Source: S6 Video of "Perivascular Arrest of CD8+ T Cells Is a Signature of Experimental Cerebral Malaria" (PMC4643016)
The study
The authors use two-photon microscopy through the thinned skull of living, anaesthetised mice to study T cells in the brain during infection with Plasmodium berghei ANKA, which causes experimental cerebral malaria, or P. berghei NK65, which does not.

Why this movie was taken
It is one of two example movies of the NK65 infection, for comparison with ANKA movies. The meninges of an hCD2-DsRed C57BL/6 mouse are filmed on day 7 after infection. Red is DsRed, expressed in T cells (hCD2 can also be expressed by NK and B cells). Cyan is Qtracker 705 non-targeted quantum dots, injected intravenously to show blood vessels. The caption does not explain the small yellow-green specks. Single panel, maximum intensity projection of a volume about 283 x 283 x 30 µm, 2 µm Z step. The printed clock runs from 00m 00s to 18m 43s (the caption says 17 min). Scale bar 50 µm.

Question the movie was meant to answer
Where are the T cells relative to the blood vessels, and how, if at all, do they move over this period?

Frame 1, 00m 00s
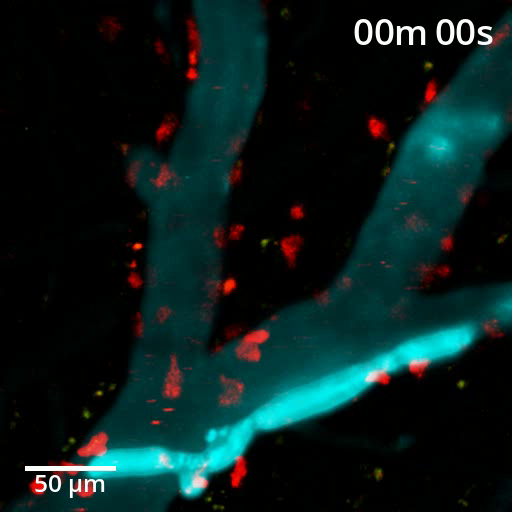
The system is the meningeal circulation on day 7 of P. berghei NK65 infection. Wide branching vessels, about 40 µm across and probably venules, carry blood over the brain surface, and a narrower vessel crosses them. In inflamed venules generally, activated endothelium captures passing T cells, which roll, arrest, crawl along the lumen and may then cross into the perivascular space and meninges. NK65 does not cause cerebral malaria, so the movie probes how T cells position themselves and move without that syndrome.

T cells have already gathered here. Many DsRed+ cells line the vessel margins, others overlap the lumen, including an elongated cell and a touching pair near the junction, and a few sit in the tissue between branches. The projection spans 30 µm of depth, so an overlapping cell could be in the blood, on the luminal wall or just outside the vessel. A few may be NK or B cells.

Blood is probably flowing: short DsRed streaks within the wide vessels fit cells swept past during only a few scan lines, whereas whole cell outlines imply slower or arrested cells. The quantum dots stay largely within sharp vessel borders, with no obvious leakage, although these large particles would miss subtle leaks. Elongated shapes suggest crawling, but later frames must show it.

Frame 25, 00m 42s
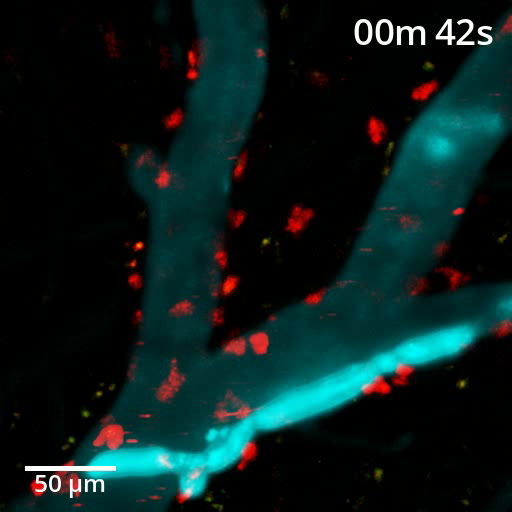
Individual T cells crawl and change shape while staying close to the vessel wall, so at least part of this population is motile rather than simply lodged. At the junction, the touching pair separates only by the last volume, one cell shifting about 8 µm. A cell nearby spreads into a forked shape, and another lower in the trunk moves roughly 11 µm, or about 15 µm/min. These speeds fit actin-driven crawling and are far too slow for cells carried freely in blood. The elongated cell keeps its thin end in place while its body bends, perhaps a uropod held by adhesion.

Cells beside the narrow vessel also move several micrometres, and between the branches the lower cell appears to move up to its neighbour. Directions differ, which argues against tissue drift. Several marginal cells barely move, perhaps held by firmer adhesion.

Brief streaks keep changing position, supporting continued flow, and the quantum dots remain confined. Whether the overlapping cells are luminal or perivascular is still unresolved.

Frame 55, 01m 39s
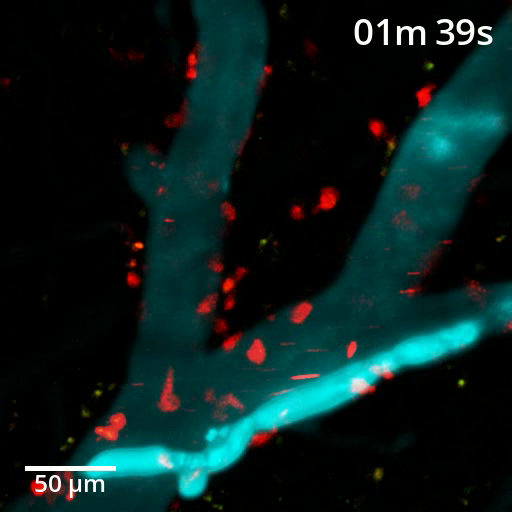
T cells are patrolling along and around the vessels instead of being carried through them, moving about 10-17 µm over this minute. Beside the narrow vessel, a pair creeps one way and partly overlaps it while a lone cell farther along moves the opposite way. Within the left branch, one cell crosses about 13 µm toward the side wall, and another shifts from the margin of the trunk to over its lumen. These mixed and transverse paths fit crawling on the wall better than passive transport, but the projection cannot say which side of the wall.

The elongated cell becomes a teardrop with a broad end advancing and a narrow tail behind, strengthening the idea of a polarized cell with a uropod. Between the branches, the contacting cells part as one travels about 17 µm, so the contact was brief. Several marginal cells stay put.

In the trunk, a compact cell and a bright streak appear only in the last volume, probably blood-borne cells passing or newly slowed. Quantum dots remain confined.

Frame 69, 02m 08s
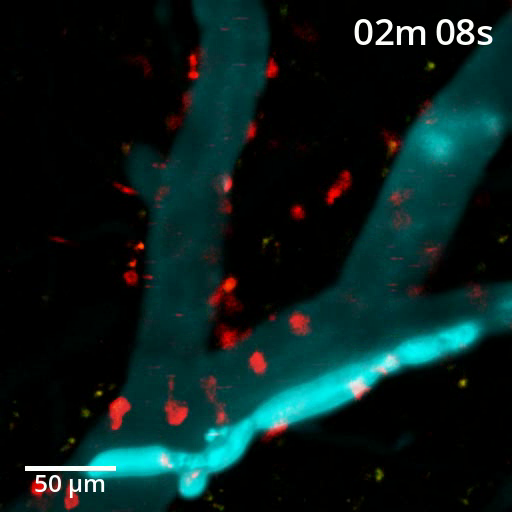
T cells keep crawling at about 12-20 µm/min, each on its own course. The teardrop cell's body advances about 7 µm while its tail thins to a strand pointing back to where it was, as expected if a uropod stays adhered while the front pulls ahead. Its neighbour stretches from a fork into a long, broken-looking shape. Two rounded cells in the trunk shift about 6 µm the same way, but the cell near the trunk's edge compacts and moves roughly 10 µm the opposite way, which argues against drift or passive drag by flow.

The compact cell and bright streak seen in the trunk are gone by the next volume, which favours blood-borne cells passing through.

Outside the vessels, one cell between the branches elongates and travels several micrometres as its former partner stays still, and another approaches the right branch's wall. At the fork, marginal cells bunch more closely, perhaps sharing adhesive or chemokine-rich sites. Quantum dots remain confined.

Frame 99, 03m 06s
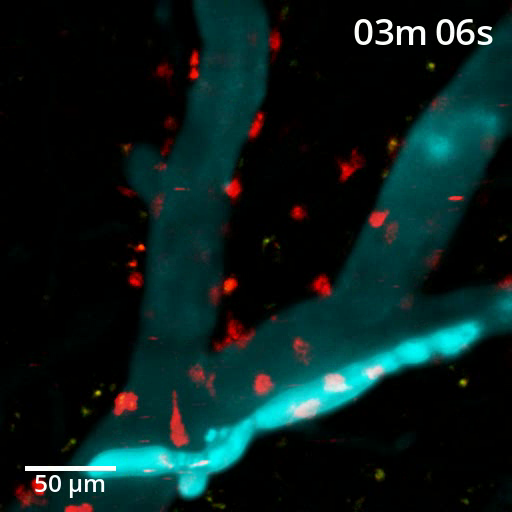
T cells go on crawling at about 9-21 µm/min, and one appears from over a vessel into the tissue. At the crotch where the right branch meets the trunk, a dim, mottled cell starts well inside the vessel outline, creeps about 19 µm outward in under a minute and brightens as it reaches the border, until it sits just outside. This fits extravasation, but the crawling pace and the brightening at the edge suit equally well a perivascular cell emerging from beneath the blood-filled vessel. In the right branch, another cell compacts and advances about 15 µm toward the side wall.

The teardrop cell advances about 12 µm and its tail now follows, as if the uropod's adhesions have released and contraction pulls the rear in. Its forked neighbour moves the opposite way, while two rounded trunk cells travel 12-15 µm together. Along the narrow vessel, cells crawl toward one another and now overlap it. Between branches, one cell sprouts protrusions as its former partner stays still.

A transient dashed streak about 70 µm long runs along the right tributary, consistent with a cell swept along in flowing blood. Quantum dots remain confined.

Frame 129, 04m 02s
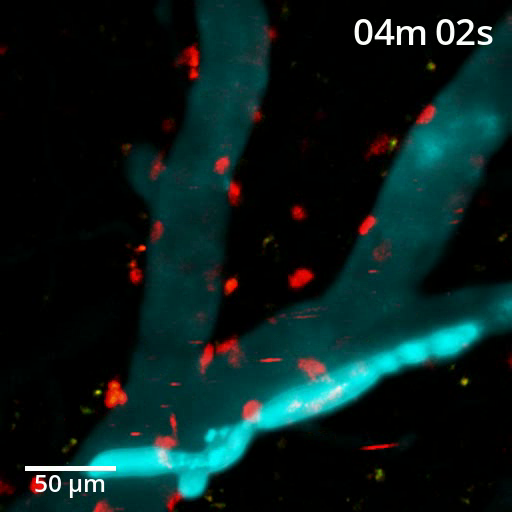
T cells keep crawling, and at least one T cell outside the vessels is moving into the meningeal tissue. The cell at the crotch of the right branch travels about 12 µm farther from the wall, so it is motile there. This suits earlier extravasation without proving it. The cell with protrusions goes the other way, about 20 µm toward the right branch's wall, while its former partner stays still.

The teardrop cell's front spreads sideways where it meets the narrow vessel as its tail shortens from the rear to a stub, probably by contraction after adhesion is released. Its forked neighbour rounds into a head with a thin tail, crawls about 10 µm and meets the cells at the left crotch. The two rounded trunk cells advance about 11-15 µm toward the narrow vessel, where overlapping cells lose distinct outlines.

A whole cell newly appears over the left branch in the last volume, possibly just arrested from blood. Streaks increase, consistent with continued flow; one lies near a faint thin vessel. Quantum dots remain confined.

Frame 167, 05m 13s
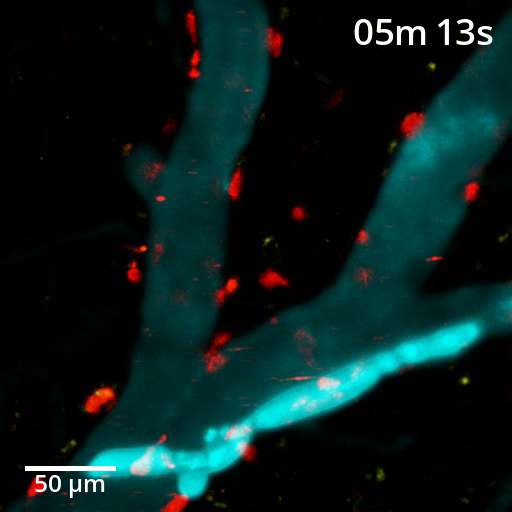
The vessel wall now appears to capture and release T cells as well as carry crawling ones. A whole cell over the left branch, noted earlier as possibly arrested, stays about 40 s and then vanishes just as a file of four or five DsRed+ spots runs down that wall into the trunk. The file is gone in the next volume. It is probably one cell rolling, imaged repeatedly as the focus stepped through depth: roughly 55 µm in 14 s or less, at least 15 times crawling speed. Several cells in single file, or the missing cell merging with its marginal neighbour, remain possible.

In the right branch, a faint cell compacts at the side wall and stays, perhaps newly arrested.

Crawling continues. The teardrop cell and both rounded trunk cells move about 13-15 µm onto the narrow vessel, and a cell emerges beyond it. In the tissue, the crotch cell travels another 15 µm from the right branch, while another appears to stretch back to that wall and join a marginal cell. Quantum dots remain confined.

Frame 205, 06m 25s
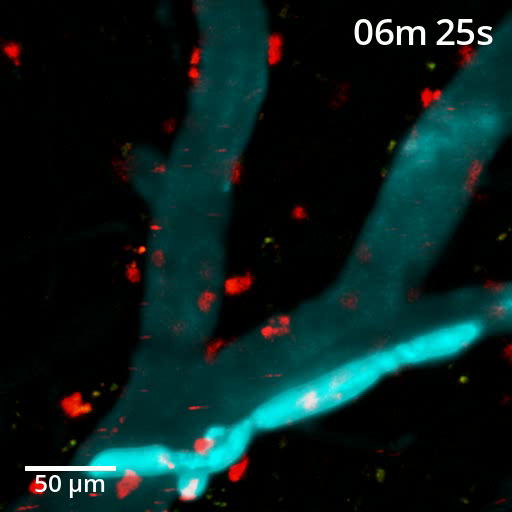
T cells continue to crawl at about 8-18 µm/min, and one has crossed the tissue between two vessels. The cell that left the right branch's crotch covers a further 20 µm, reaches the left branch's wall and merges in outline with a marginal cell there. That cell's former partner rounds up and shifts about 8 µm over the lumen. Beside the trunk, a lobed cell travels about 13 µm away from the wall. Some T cells therefore patrol outside the vessels in both directions, and nearness to a wall need not mean a cell is about to enter or leave blood.

On the right branch, a marginal cell stretches and advances about 18 µm away from the junction while two fainter cells move toward it, so flow alone cannot set their direction. A tailed cell crosses the narrow vessel and emerges on its other side, placing it over or beneath that vessel, not confined within it.

Brief streaks still indicate blood flow, one solitary tissue cell stays put, and quantum dots remain confined.

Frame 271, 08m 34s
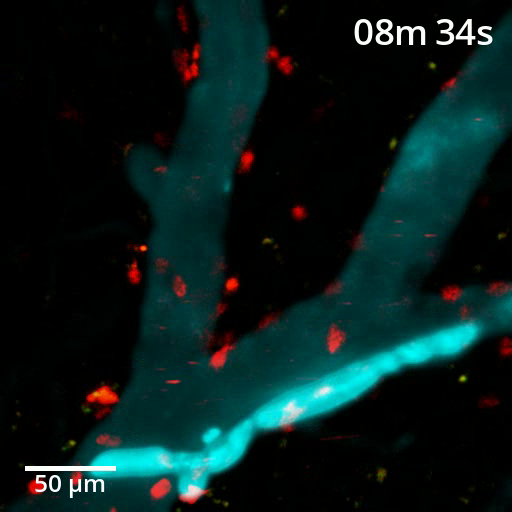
T cells keep patrolling at about 10-16 µm/min, following walls for long stretches but turning freely. One travels some 34 µm along the trunk's margin into the left crotch, broad end leading and a tail trailing, the polarity of an amoeboid cell. Another cuts across the left branch, then turns along its axis, so flow is not simply pushing it. A third crosses the trunk toward the narrow vessel.

Outside, the lobed cell beside the trunk reverses after a pause and returns about 15 µm toward the wall, more like local searching than committed exit. The merged pair on the left branch separates: one stays compact as the other spreads along the wall toward the crotch, so this contact too was temporary. A second cell crosses the narrow vessel, so it also lies over or beneath it.

Higher on the left branch, several cells cluster at one wall, while a cell opposite brightens just outside the margin; extravasation is possible but unproven. The solitary tissue cell remains still, and quantum dots stay confined.

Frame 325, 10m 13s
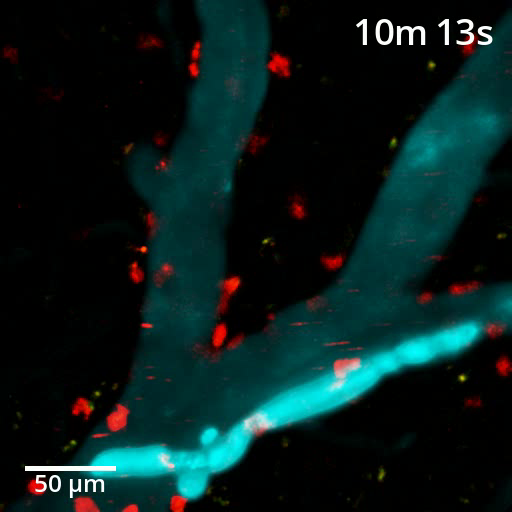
T cells keep crawling at about 7-13 µm/min, and the lobed cell beside the trunk crosses the vessel border, moving about 15 µm until it lies over the lumen. It stays bright and keeps its crawling pace, so it is most simply moving over the vessel's outer surface, though re-entry cannot be excluded. Its companion moves about 11 µm the other way.

On the right branch, the faint cell at the side wall gradually shifts about 17 µm outward and brightens in the tissue. This is another candidate for extravasation, but a cell emerging from beneath the vessel would look similar. On the left branch, one cell leaves the wall cluster and travels about 20 µm into the tissue.

The trunk cell reaches the narrow vessel and broadens over it, while another follows that vessel for about 20 µm. The cell in the left crotch reverses, leaving a chain of neighbours along the wall. The solitary tissue cell changes shape but barely travels, so staying put does not mean it is inert. Quantum dots remain confined.

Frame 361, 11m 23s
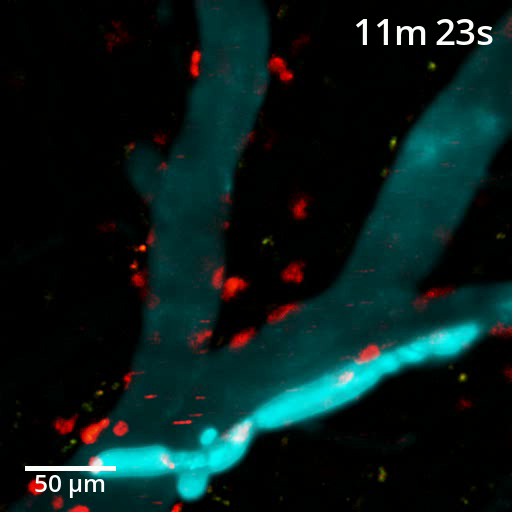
A T cell appears to pass from rolling to arrest on the left branch's wall. A file of DsRed+ spots about 40 µm long runs down that wall toward the trunk. In the next volume the file is gone and one whole cell sits about 37 µm beyond its leading end, shifting only about 2 µm by the volume after. This fits selectin-type rolling followed by integrin-mediated adhesion, though the link between file and cell is inferred. Another rounded cell appears over the trunk in the last volume, perhaps also just captured.

Outside, the lobed cell turns back across the trunk's border, about 15 µm, still bright, which favours crawling over the vessel's outer surface rather than re-entry. The extravasation candidate travels about 22 µm farther from the right branch, so it is motile in the tissue.

At the crotch, one cell slides about 10 µm over the lumen and dims as two neighbours elongate along the opposite wall. Cells on the narrow vessel creep in opposite directions. The solitary tissue cell stays put, and quantum dots remain confined.

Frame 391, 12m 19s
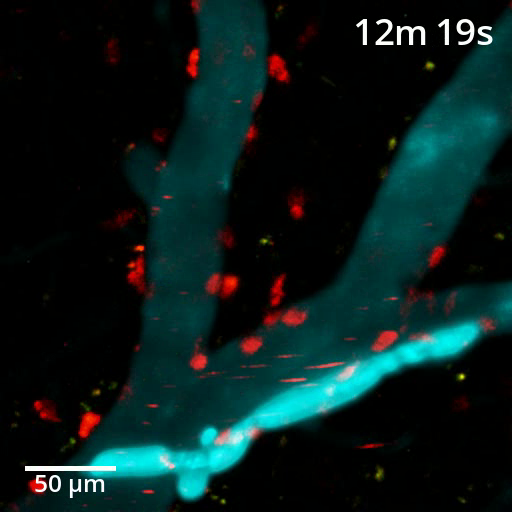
T cells keep crawling at roughly 6-14 µm/min while others are only briefly held. The rounded cell over the trunk, noted last time as perhaps captured, vanishes by the next volume, so at most it paused. Streaks multiply along the trunk, as expected for cells swept past in blood, and one over the faint thin vessel below suggests that vessel is perfused too.

At the left crotch, a faint, spread cell pinches into a dumbbell, then becomes a round body with a thin tail about 12 µm on. Its front probably pulls the bulk forward through a narrow contact, but transmigration is unproven.

On the right branch, a faint cell over the lumen moves about 12 µm to the outer wall and brightens there, consistent with either extravasation or emergence from beneath. The earlier extravasation candidate stretches and travels about 13 µm toward the trunk's wall, so leaving one wall does not mean leaving the perivascular zone.

The solitary tissue cell stays put, and quantum dots remain confined.

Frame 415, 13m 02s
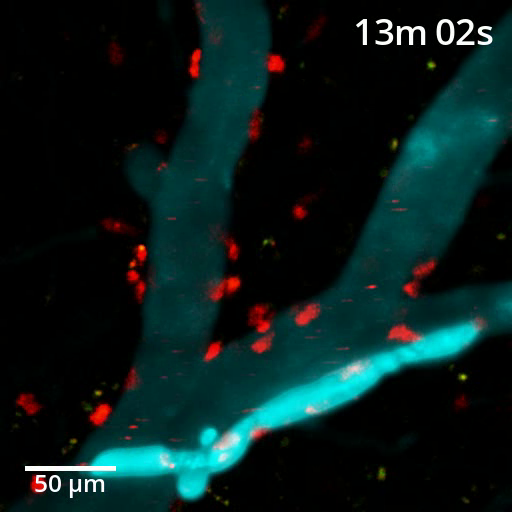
T cells keep crawling at about 8-22 µm/min, and those near the junction gather along the trunk's upper wall. The tailed cell at the left crotch turns sharply: it stretches, its faint rear trailing, then compacts about 10 µm away toward that wall. Its thin tail gave no lasting direction, as expected if a T cell can rebuild its front elsewhere. The extravasation candidate travels about 16 µm to the same wall and overlaps a marginal cell, so it remains perivascular for now.

Between the right branch and its tributary, T cells that had crept along the tributary's wall to the fork lie as faint, stretched, overlapping patches, and within a volume one compact cell stands out there and stays. A crawler rounding up in the fork explains this without capture from blood, although a passing blood-borne cell may have added one brief patch. On the left branch, a faint marginal cell moves about 7 µm outward and brightens, through extravasation or emergence from beneath.

The burst of trunk streaks fades within a volume, so blood-borne T cells probably pass intermittently. The solitary tissue cell extends a thin process but barely travels; quantum dots remain confined.

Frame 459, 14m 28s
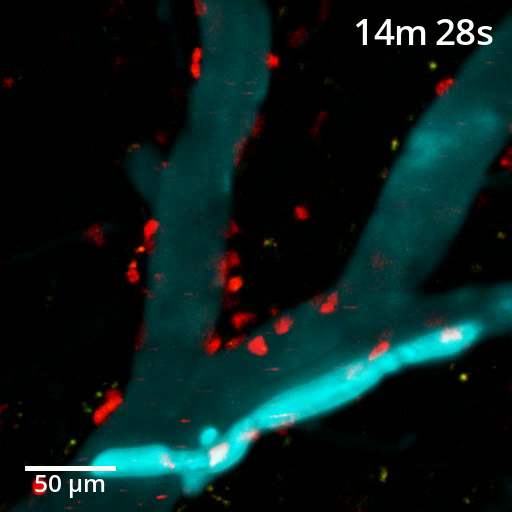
T cells keep meeting the vessel wall in brief episodes that do not always lead to arrest. A file of four DsRed+ outlines spans about 50 µm of the trunk in one volume and is gone in the next. Their differing sizes suit one rolling cell cut at successive depths, though several cells remain possible. Shorter-spaced files flash along the narrow vessel and then the right branch's far wall. On the right branch's opposite wall, a cell appears and holds its place for over 40 s, perhaps arrested from blood.

The cell in the right branch-tributary fork meets its neighbour from the outer wall, and the pair spreads into a dim, mottled patch that slides about 20 µm across the right branch at crawling speed. This fits a T cell creeping beneath the blood-filled vessel, dimmed by the blood above it, better than detachment into flow.

A rounded stub on the narrow vessel loses about a third of its quantum-dot signal from 13m45s, as a DsRed streak crosses its neck. The neighbouring vessel keeps its brightness and no dye spreads into tissue, so local washout or closure is likelier than leakage.

Two cells on the trunk's upper wall merge in outline, then separate, and two follow the narrow vessel about 15 µm. Streaks along the faint thin vessel support perfusion there. The solitary tissue cell stays put.

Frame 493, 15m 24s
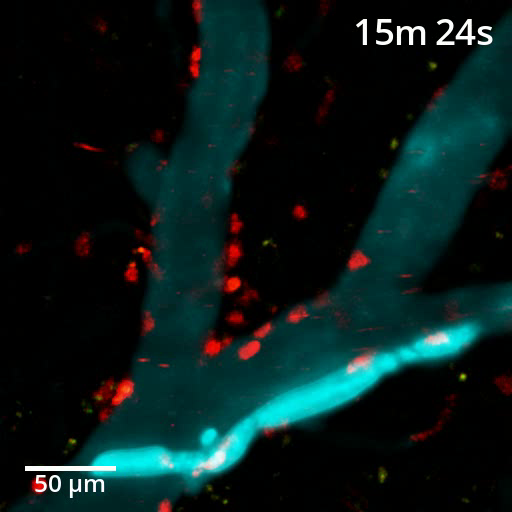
T cells keep crawling at about 10-20 µm/min, and shared stretches of wall carry traffic both ways. On the trunk's upper wall, a stretched cell slides about 18 µm past a rounded neighbour that shifts about 5 µm toward the left crotch, while another moves about 10 µm toward the right branch. Physical crowding therefore has not stopped them. The dim patch that left the fork gathers into one cell over the right branch, moves about 11 µm to the inner wall and brightens. It has thus passed from one side of this vessel to the other at crawling speed, most simply around the vessel's deep side, so brightening at a margin need not mean extravasation.

Beside the trunk, the elongated outline separates into at least two parts, the brightest advancing about 11 µm to the vessel edge, so it was probably touching cells.

Several marginal cells on both branches fade, including the one perhaps arrested on the right branch, so that arrest may have been brief; a slight depth shift could contribute.

A curved file of DsRed+ spots extends the faint thin vessel's path, further supporting perfusion. The narrow vessel's stub fades to about half its former quantum-dot signal as its neighbour stays bright. The solitary tissue cell stays put.

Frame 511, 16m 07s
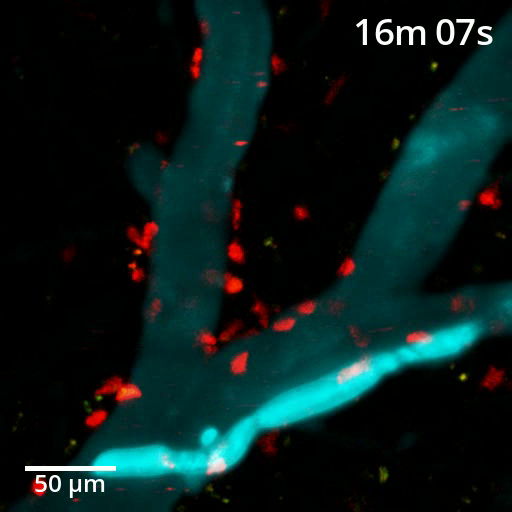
The trunk shows T cells in two modes at once: fast transit along the wall and slow crawling. A file of about five DsRed+ outlines, about 58 µm long, crosses the trunk to the narrow vessel in one volume and is gone in the next. One rolling cell imaged at successive depths fits best, covering that path in 14 s or less, at least 20 times crawling speed, without visible arrest. If each outline is one optical plane, the cell moves at roughly 10-15 µm/s; T-cell rolling in inflamed meningeal vessels is reported at about 5-18 µm/s (PMC5387098). Several cells remain possible.

Beside it, the rounded trunk cell only crawls about 9 µm away from the upper wall as two marginal cells creep 6-12 µm toward the right branch. In the crotch tissue, two cells elongate and shift toward that wall. On the right branch, the inner-wall cell compacts and moves 7 µm to the vessel edge, while a tissue cell outside the opposite wall approaches by about 10 µm.

A long curved streak again follows the faint thin vessel, then clears, as expected for repeated passage in blood. The solitary tissue cell stays put; quantum dots remain confined.

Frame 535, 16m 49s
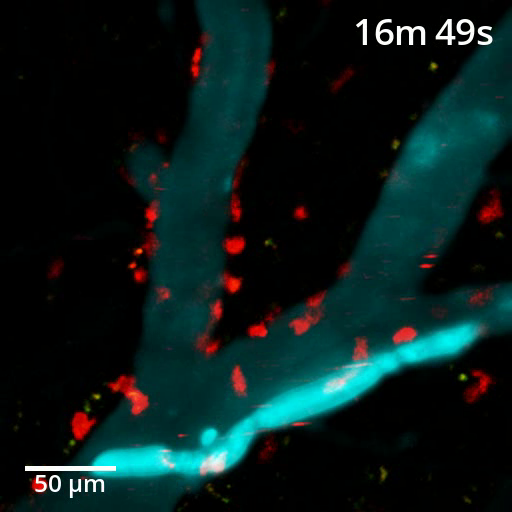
T cells in the perivascular tissue and along the walls keep exchanging places, at about 9-25 µm/min. At the left crotch, the elongated tissue cell slides about 14 µm into the angle as the cell there appears to stretch and move about 18 µm up the left branch's wall. A second tissue cell compacts at the trunk's upper wall. The crotch therefore seems to be a busy corridor for T cells rather than a fixed trap, although what attracts them is unknown.

The rounded trunk cell elongates and continues about 10 µm away from that wall, while two marginal cells advance toward the right branch and come into contact. On the left branch's far wall, touching cells separate, one moving about 11 µm along it.

A bright cell high on the left branch and a short file at the trunk's lower edge each last only one volume, fitting transient passage or rolling without arrest. The solitary tissue cell stays put; quantum dots remain confined.

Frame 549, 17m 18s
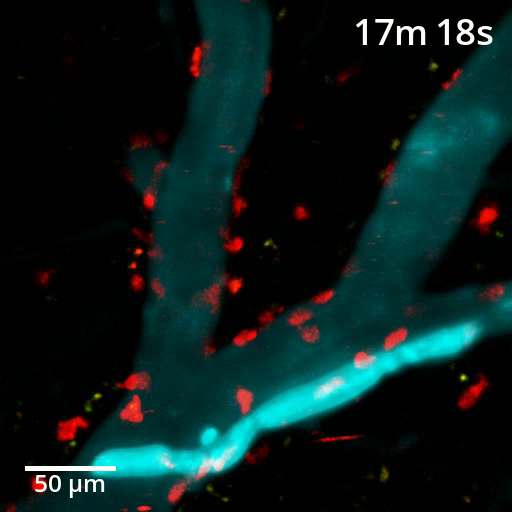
T cells keep crawling, at about 10-23 µm/min, and several contacts dissolve within a volume or two, as expected of brief touching between motile cells. On the trunk's upper wall, the contacting group resolves into three cells, two now over the lumen. The long outline beside the trunk also splits into two cells, while a third in the tissue puts out protrusions and moves about 7 µm away. At the left crotch, the cell that stretched up the left branch's wall draws in its faint rear, then spreads and dims as it shifts about 8 µm farther over the branch, beside an even fainter cell already there. The tissue cell that had slid into the angle is left behind and fades.

The rounded trunk cell travels about 11 µm to the narrow vessel. Beyond that vessel, a line of outlines appears along the trunk's lower margin in the last volume, either one rolling cell or several crawlers. Two cells also appear on the right branch's inner wall, possibly newly captured.

Streaks recur along the faint thin vessel. The solitary tissue cell stays put; quantum dots remain confined.

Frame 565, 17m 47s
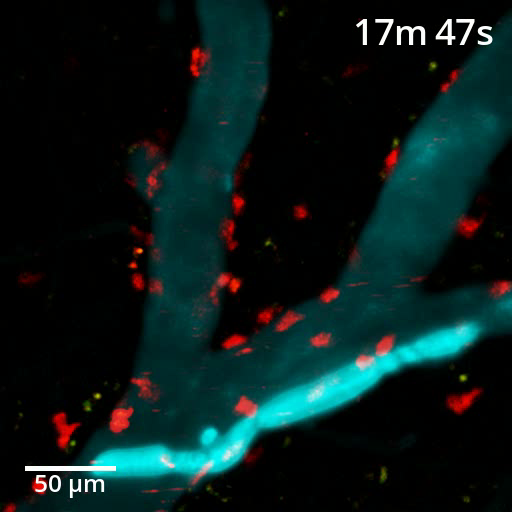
T cells keep crawling at about 12-25 µm/min, and one on the left branch squeezes past the vessel's edge. The broad, faint cell that had climbed from the crotch thins over the lumen, a small bright spot forms at its end nearest the side wall, and this becomes a compact body at the vessel edge about 12 µm on, with a faint tail behind. The shape recalls diapedesis. However, this T cell stood in the outer angle of the crotch, clear of the vessel outline, about two minutes ago, so crawling flattened around the vessel's surface is the simpler reading.

On the right branch, the tissue cell outside the outer wall travels about 11 µm to touch it. An inner-wall cell stays, brightens and shifts about 6 µm, so it has settled on the wall at least briefly. On the trunk, upper-wall cells move in both directions, while two left-edge cells diverge, one becoming ragged.

Parts of the line along the trunk's lower margin persist for another volume, favouring several crawlers over the rolling cell I suggested. The solitary tissue cell stays put; quantum dots remain confined.

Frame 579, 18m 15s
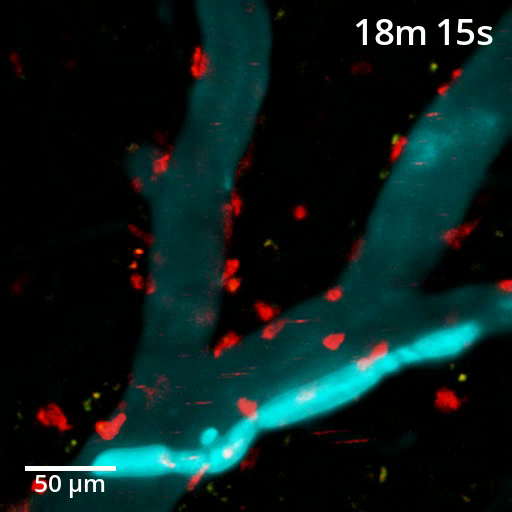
The cell squeezing round the left branch's edge completes its passage: its compact body elongates, moves about 7 µm and ends just outside the vessel border beside its neighbour. Its tail still trails over the lumen one volume earlier and is then drawn in, so one cell made the move; the faint patch left over the lumen is a second cell that was already beside it. Diapedesis is still possible, but a cell that began outside the vessel more probably crawled around its surface.

On the right branch, movement is in the opposite sense. The tissue cell that had touched the outer wall pushes its broad front about 7 µm over the vessel border, its tail trailing into tissue, most simply crawling over the outer surface. T cells elsewhere crawl about 6-10 µm: one leaves the trunk's left edge through the tissue, and its ragged neighbour spreads and dims.

A compact body near the left crotch lasts one volume, fitting transient passage. Streaks increase in the trunk and recur along the faint thin vessel. The solitary tissue cell stays put; quantum dots remain confined.

